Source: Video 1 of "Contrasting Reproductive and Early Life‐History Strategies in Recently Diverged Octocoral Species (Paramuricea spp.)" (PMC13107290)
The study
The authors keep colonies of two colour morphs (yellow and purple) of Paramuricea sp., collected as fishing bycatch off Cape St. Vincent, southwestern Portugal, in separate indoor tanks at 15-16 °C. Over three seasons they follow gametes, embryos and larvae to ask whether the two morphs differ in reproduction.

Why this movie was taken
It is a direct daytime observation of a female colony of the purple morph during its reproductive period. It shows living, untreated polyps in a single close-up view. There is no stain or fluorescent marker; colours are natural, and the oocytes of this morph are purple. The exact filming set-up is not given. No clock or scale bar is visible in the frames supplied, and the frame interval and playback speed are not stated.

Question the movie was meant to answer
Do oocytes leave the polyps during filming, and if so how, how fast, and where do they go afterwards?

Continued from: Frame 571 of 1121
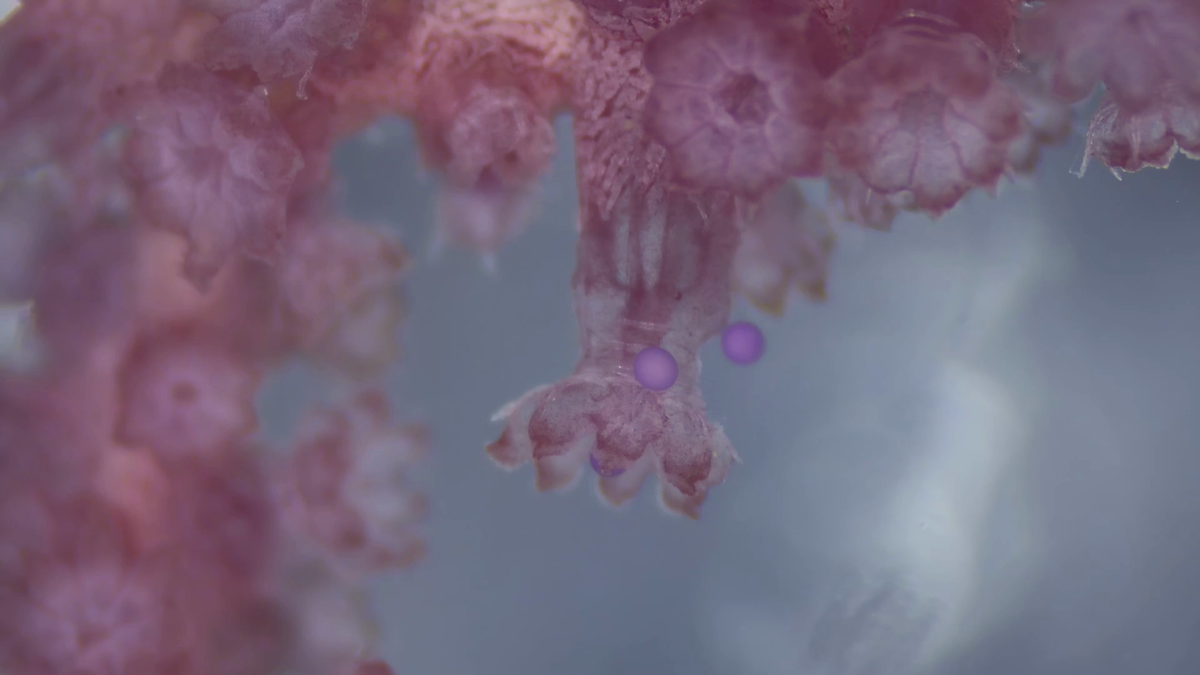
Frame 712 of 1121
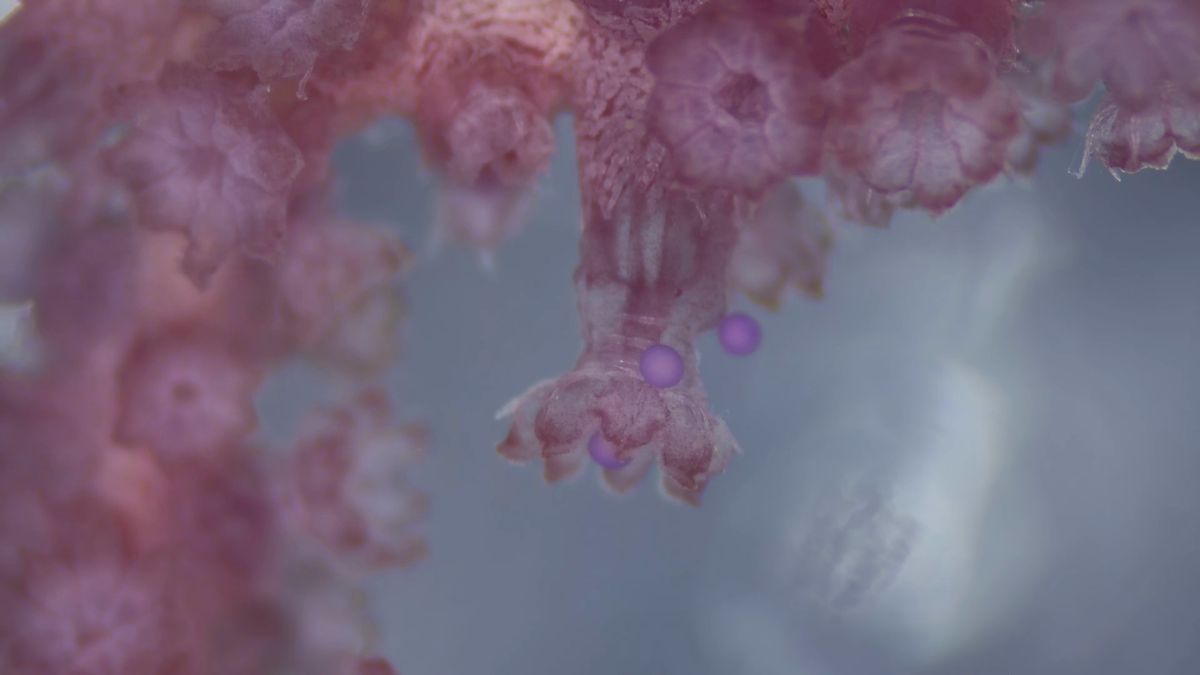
The polyp keeps the third oocyte within its tentacle crown rather than casting it off. Early in the interval a tentacle uncovers more of this body, showing a smooth, rounded margin with the same pigmentation as the two external oocytes. This strengthens its identification as an oocyte. It then stays between the tentacles and shifts baseward with them as the polyp shortens slightly further. Tentacle contact, mucus or incomplete passage from the mouth could hold it there; the mouth is still hidden, so complete exit is unproven.

The column oocyte creeps sideways, while the outer one moves baseward and inward until it meets or overlaps the column's edge, narrowing the gap between them by roughly a fifth of a diameter. Neighbouring polyps hold still, so whole-view movement explains this poorly. Mucus drawn along by the shortening polyp, or a weak surface current, could do so. Continued closeness favours retention over immediate drift, but no strand is visible and near-neutral buoyancy remains possible.

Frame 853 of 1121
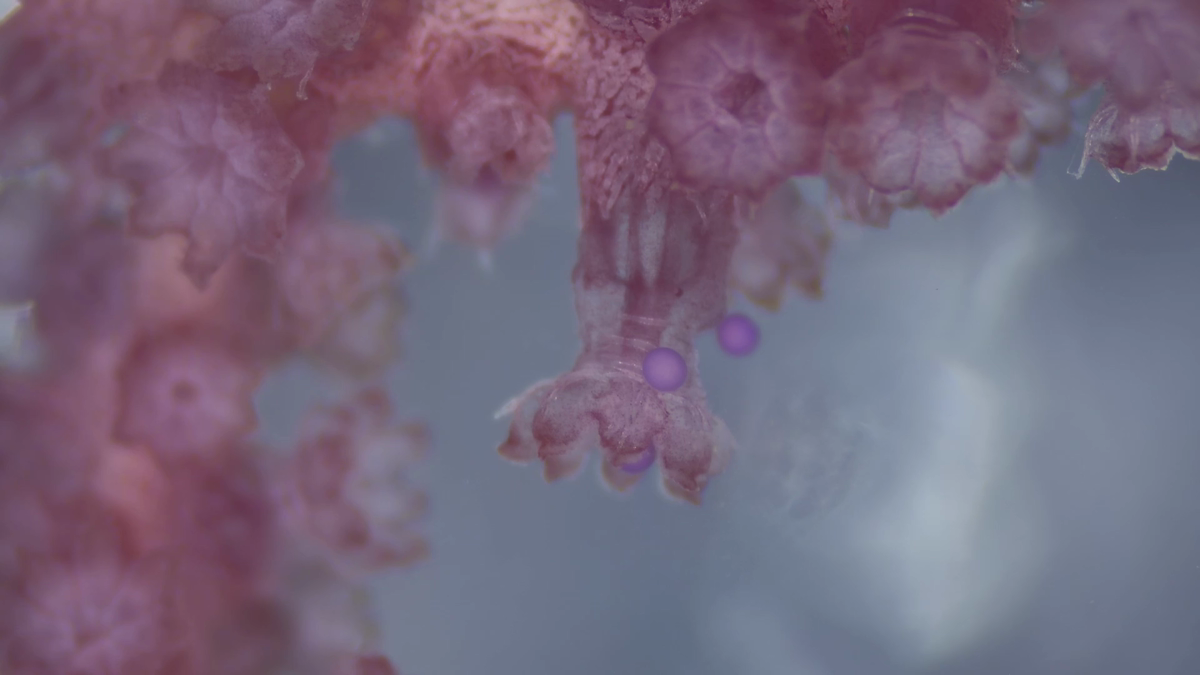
The polyp is now moving its third oocyte across the tentacle crown without letting it go. The oocyte slides gradually behind one tentacle, almost disappears, then re-emerges at that tentacle's opposite edge, on the side nearer the outer oocyte. It travels most of its own diameter while the tentacles barely change posture, so it is not firmly gripped by them. Such freedom makes a position outside the mouth, on or above the oral disc, more likely than incomplete passage, although the mouth is still hidden. Ciliary flow, mucus sliding over the disc or slight tentacle pressure could drive this slow movement; none is visible.

The polyp's shortening has largely stopped, and the outer oocyte holds station while the one over the column shifts only slightly. The third oocyte's movement therefore does not depend on continued contraction. All three remain close to the polyp, which favours at least short-term retention, but no mucus strand is visible and neutral buoyancy could still explain the two beside the column.

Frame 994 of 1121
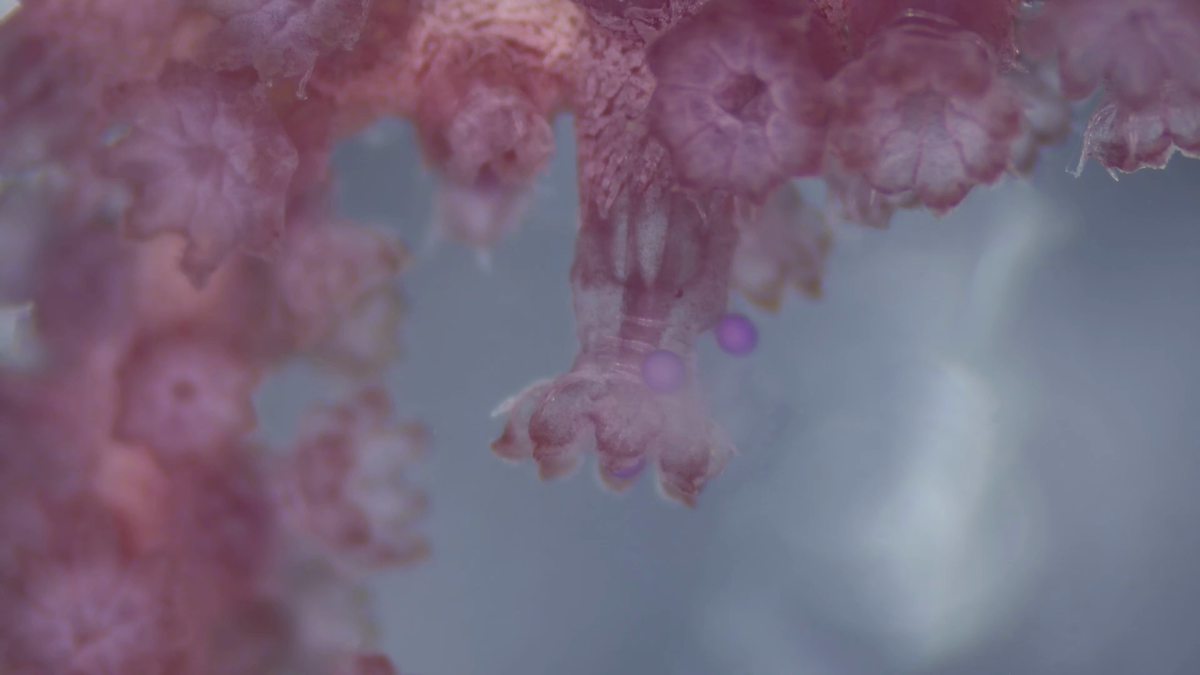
The polyp keeps all three oocytes close and sheds no more, even as something drifts past. A faint, translucent, textured body, several oocyte diameters across, moves slowly in from open water toward the crown. It hazes the outer oocyte midway, then that oocyte clears as the haze spreads over the column oocyte and nearest tentacles. It therefore lies in front of them, and the column oocyte's paler look is veiling, not lost pigment. It could be a mucus shred, suspended floc or a gelatinous animal.

Both column-side oocytes hold station as it passes. If the water around them moves similarly, they must be tethered, probably by mucus, but the drifting body may lie in a different flow nearer the camera, so this only modestly favours retention.

The third oocyte, late in the interval, edges partway back behind the tentacle it emerged from, partly because the crown itself shifts slightly that way. It is thus loosely held within the crown, and its earlier crossing was not steady outward transport.

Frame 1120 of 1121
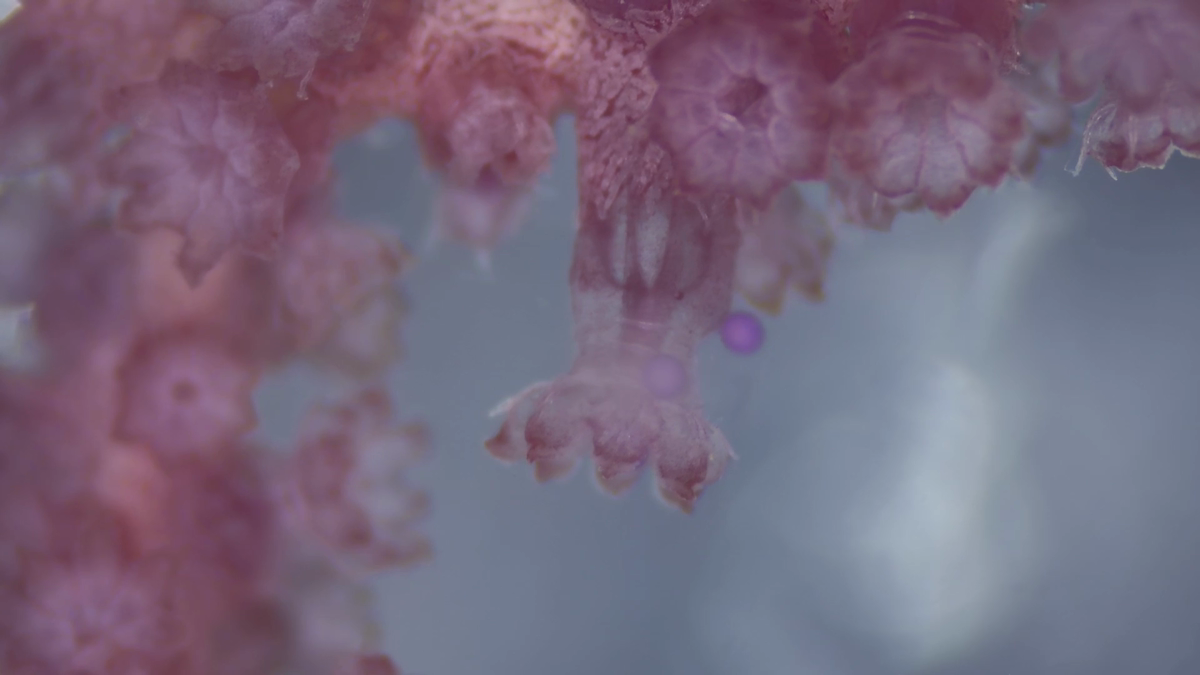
The polyp still holds its third oocyte in the crown. The oocyte shrinks to a thin crescent beside a tentacle and vanishes around the middle of the interval, without appearing in the open water beyond the tentacle tips. In the last frames a small pigmented sliver shows at that tentacle's edge, on the side facing the outer oocyte, where the third oocyte last emerged. It had therefore probably slid behind the tentacle and is coming out again, rather than escaping, although the sliver is small. The crown extends slightly, so small tentacle movements may have helped, as may mucus or ciliary flow.

The drifting translucent body now veils more of the crown and upper column, paling the column oocyte, which stays in place. During a spell of unsteady view, the outer oocyte swings to and fro beside the polyp by up to about two thirds of its diameter, far more than the column oocyte, and ends within about a sixth of a diameter of where it began. Parallax may contribute, but a limited excursion followed by return again favours compliant tethering over free drift. The movie thus ends with slow, probable oral release and short-term retention beside the polyp; mucus attachment and lasting surface brooding remain unproven.

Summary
In a female octocoral colony, ripe oocytes leave a polyp's gastrovascular cavity through its pharynx and mouth. No clock is visible, so times are frame numbers. At frame 1, two round oocytes already lie beside one extended polyp, apparently outside it, while an elongated pigmented body, probably a third oocyte, sits in its column. This body moves steadily mouthward past a pale line on the column, about one oocyte diameter per 230 frames, and is out of sight behind the column oocyte by about frame 400, leaving a duller tube, probably the pharynx. Near frame 487 a third rounded oocyte appears in the crown, probably the same one, and the polyp's slight shortening quickens at that point. Local squeezing or cilia probably drove the earlier transport. The oocyte lingers in the crown, slides behind a tentacle, re-emerges by frame 853 and is hidden again after the middle of the last interval; a pigmented sliver at the end suggests it is still there. The two column-side oocytes swing relative to the polyp around frames 232-241 and again around 1021-1061, return close to their places, and otherwise only creep. Mucus tethering is probable but unseen; near-neutral buoyancy in quiet water remains possible.

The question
The movie answers partly. One oocyte very probably leaves by the mouth: the internal mass advances and clears from view in frames 1-400, and an oocyte appears in the crown near 487 and is clearer by 712. The mouth is hidden and the last stretch is covered by the column oocyte, so exit is inferred. Transport is slow, spanning hundreds of frames, with no forceful ejection; entry into view takes only some 20 frames, but real speed is unknown. Afterwards, the two external oocytes remain beside the polyp through frame 1120, and the third probably stays in the crown, favouring short-term retention over immediate drift. Lasting surface brooding and fertilisation are not shown.

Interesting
1. The oocyte may be highly deformable. The internal body is elongated at frame 1, whereas released oocytes are round. Softness could allow passage through a narrow pharynx without rupture. Fairly sure, since the pigment travels and leaves a duller tube behind, which fixed pharyngeal pigment would not do. Side-on, high-magnification filming and measurements of oocyte stiffness would test this.

2. Transport and polyp shortening may be separate steps. The internal mass moves steadily while the column stays extended; shortening quickens only as the oocyte appears, mostly follows it, and is confined to this polyp. It may clear the oocyte from the mouth, reflect water lost through an open mouth, or merely coincide. Low to moderate confidence from one event. Filming many polyps with a clock, with and without a muscle relaxant, would test this.

3. Surface transport may reposition released oocytes. The column oocyte creeps about four fifths of a diameter sideways, mostly one way, while the outer one stays close. Cilia or yielding mucus could carry it toward a brooding site. Low confidence, as weak currents could do this. Tracer beads, mucus staining and gentle controlled flow would separate these causes.

